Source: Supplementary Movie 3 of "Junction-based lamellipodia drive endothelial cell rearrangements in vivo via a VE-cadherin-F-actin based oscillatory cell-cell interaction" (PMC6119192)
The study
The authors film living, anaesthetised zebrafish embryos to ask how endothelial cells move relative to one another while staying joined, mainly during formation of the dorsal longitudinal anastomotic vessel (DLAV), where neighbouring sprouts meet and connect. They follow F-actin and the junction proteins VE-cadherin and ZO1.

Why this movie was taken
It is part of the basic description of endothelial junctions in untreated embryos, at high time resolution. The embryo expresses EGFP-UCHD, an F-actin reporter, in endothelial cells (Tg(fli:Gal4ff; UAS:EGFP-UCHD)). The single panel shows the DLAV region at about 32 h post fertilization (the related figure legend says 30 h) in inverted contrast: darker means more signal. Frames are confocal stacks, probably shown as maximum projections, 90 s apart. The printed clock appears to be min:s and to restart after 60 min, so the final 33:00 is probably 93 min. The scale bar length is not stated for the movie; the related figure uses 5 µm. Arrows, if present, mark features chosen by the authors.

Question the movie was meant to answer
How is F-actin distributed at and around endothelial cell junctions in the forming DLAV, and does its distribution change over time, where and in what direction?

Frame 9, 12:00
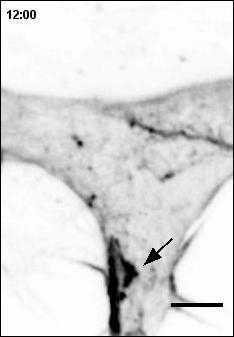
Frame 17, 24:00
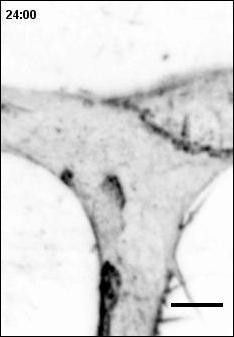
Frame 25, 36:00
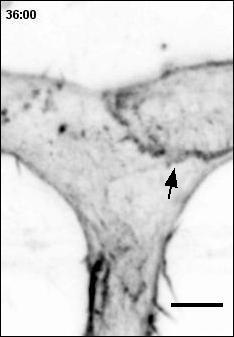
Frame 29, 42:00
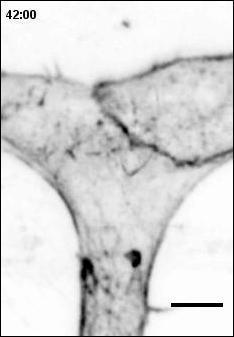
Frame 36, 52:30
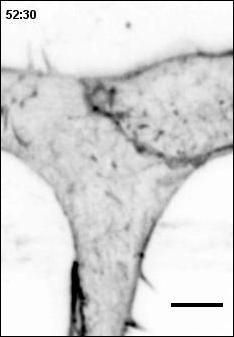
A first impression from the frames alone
The contact alternates between thin, straight actin lines and diffuse fans, with partial net gain: a possible tension-gated ratchet. Seen: the contact is a thin, nearly straight or smooth line at 12:00, 42:00, reset 03:00 and reset 24:00. In between it loosens into fans or folds (36:00; reset 04:30, 09:00, 27:00), and a dense line usually re-forms near the advanced edge. The straight states are about 30, 21 and 21 min apart, although shorter sharpenings (e.g. 57:00) occur between them. Known: loss of junctional tension can trigger Arp2/3-driven intermittent lamellipodia in cultured endothelium. Inference: contraction straightens the junction, relaxation licenses protrusion, and re-formed junctional actin stores part of the gain. Whether there is a true period is unproven with one contact and few cycles.

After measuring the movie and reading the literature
Local actin fans at a vessel-cell contact, already reported
At one contact between zebrafish vessel cells, a sharp actin line locally opens into short-lived fans, but without a detectable 21-minute cycle or a measurable link to advance, and these fans are the junction-based lamellipodia that the source paper already describes; whether tension controls them is untested.

When sprouts join to form the zebrafish dorsal vessel, their cells slide over one another while staying attached. At one contact in one embryo, F-actin is sometimes a crisp line and sometimes opens into fans. The first reader proposed that tension pulls the contact straight about every 21 minutes, relaxation lets fans out, and each cycle keeps some gain.

First, what failed. Tension cannot be tested: there is no myosin, force, cutting or ROCK data. Geometric predictions that can be tested mostly came out against the idea. Only 10 of 20 detected fans were followed by advance relative to the stalk, against 60% of all points, and local width does not predict local advance. Straightness does not lead widening; there is only a weak same-time relation (r = -0.17), part of which tracing may cause. One of the four 'straight' frames ranks as clearly straight. No 21-minute peak appears, though a weak one could be missed. About half the raw advance over frames 15-63 is the vessel moving left, and between frames 24 and 57 the contact gains nothing against the stalk.

What is there: three of four named fan frames are wider than all four named line frames, and sharpness persists beyond a frame. Fans are local: 19 of 20 span less than half the contact.

The paper's other movies show the familiar form. Fans come and go by eye in three of five opened. In Movie 4, one aortic junction steps forward and back with net gain and is brighter after forward steps. In Movie 6, one fan opens and closes between two junction lines in about six minutes.

The source paper is about these structures. It calls them junction-based lamellipodia, shows this contact in Fig. 2c,d, gives a median life of six minutes, plots forward and backward movement in Fig. 3, shows old and pioneering junctions in Fig. 5, and draws the ratchet in Fig. 8. Its autocorrelations decay within minutes. So the alternation and the ratchet are already in print, and my coarse trace of this single contact does not independently show the ratchet.

What remains is the tension gate. Nearby work makes it plausible: pulsed myosin straightens junctions in this vessel, and tension loss releases lamellipodia in cultured endothelium. I put it at 10%. Deciding it would take Myl9a with UCHD at 10-20 s sampling, and cuts in both phases.

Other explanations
1. Tension-gated ratchet. About 10%. Tests it needs: myosin or tension reporter with UCHD, laser cut in both phases, ROCK inhibition; none exists in these movies. Geometric tests that could be run came out against: straightness does not lead fans, and fans do not predict gain (10 of 20). Movie 4 straightness against sharpness: rho = -0.07, p = 0.46. For: same-time local r = -0.17; 13 of 20 fans follow a straighter-than-average stretch, not significant against half (inference: binomial about 0.26); pulsed Myl9a straightens DLAV junctions (PMC11564304); loss of junctional tension precedes lamellipodia in HUVEC (PMC5738342). A weak link is not excluded.
2. Regular cycle of about 21 min. About 5%; a strong one is unlikely, a weak one not excluded.
3. Irregular protrusion with hand-picked sharp frames giving the 30/21/21 min spacing. About 80% as the origin of that spacing; compatible with JBL.
4. Tilt or focus of an unchanged junction. About 10%. No z-stack. Against: local scatter and one two-marker event at 12 s sampling.
5. Vessel drift. Shown; explains roughly half of raw advance over frames 15-63, but not the fans.

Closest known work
PMC6119192 (source, opened) is nearest: same movie, same line-fan-line alternation, same ratchet model. Left over: only the tension gate and the 21-min spacing, neither supported here.
PMC11564304 (opened, passages; Yin 2024, same laboratory): pulsed Myl9a constrictions straighten zigzag DLAV junctions; opto-RhoA straightens twisted junctions in krit1 mutants; distal myosin is linked to JBL. Same: contraction straightens this vessel's junctions. Differs: the passages read do not show relaxation triggering JBL.
PMC5738342 (opened, passages; Cao 2017): VEGF-induced junctional MLC dephosphorylation and local tension loss induce Arp2/3-dependent JAIL in HUVEC. Same: tension loss licenses lamellipodia. Differs: culture, and JAIL follow local junction dissolution, which the source paper says JBL do not.
PMC8380458 (opened, passages; Rasip1 in anastomosis): no line/fan cycle in the passages read.
PMC5680264 (abstract only): VE-cadherin tension sensor in zebrafish.

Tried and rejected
Whole-contact straightness, width, core fraction and roughness autocorrelation against AR(1): no period. Global width or straightness against advance: no consistent relation. Local kymograph: no frame-to-frame memory at a fixed contact fraction (ACF 0.02), which includes tracing noise. Local straightness, width and advance with circular-shift null and injected control: only the same-time straightness-width relation survives. Movie 4 core fraction and straightness: no 21-min peak evident, with a small non-significant-tested rise in straightness ACF at 25-29 min (0.09-0.24). Whole-frame phase correlation gave zero drift, rejected because the scale bar and border are fixed. First Movie 4 trace rejected, as it lost the junction. Frame 30 trace rejected. Not possible: z-tilt test, myosin, laser cutting, ROCK.

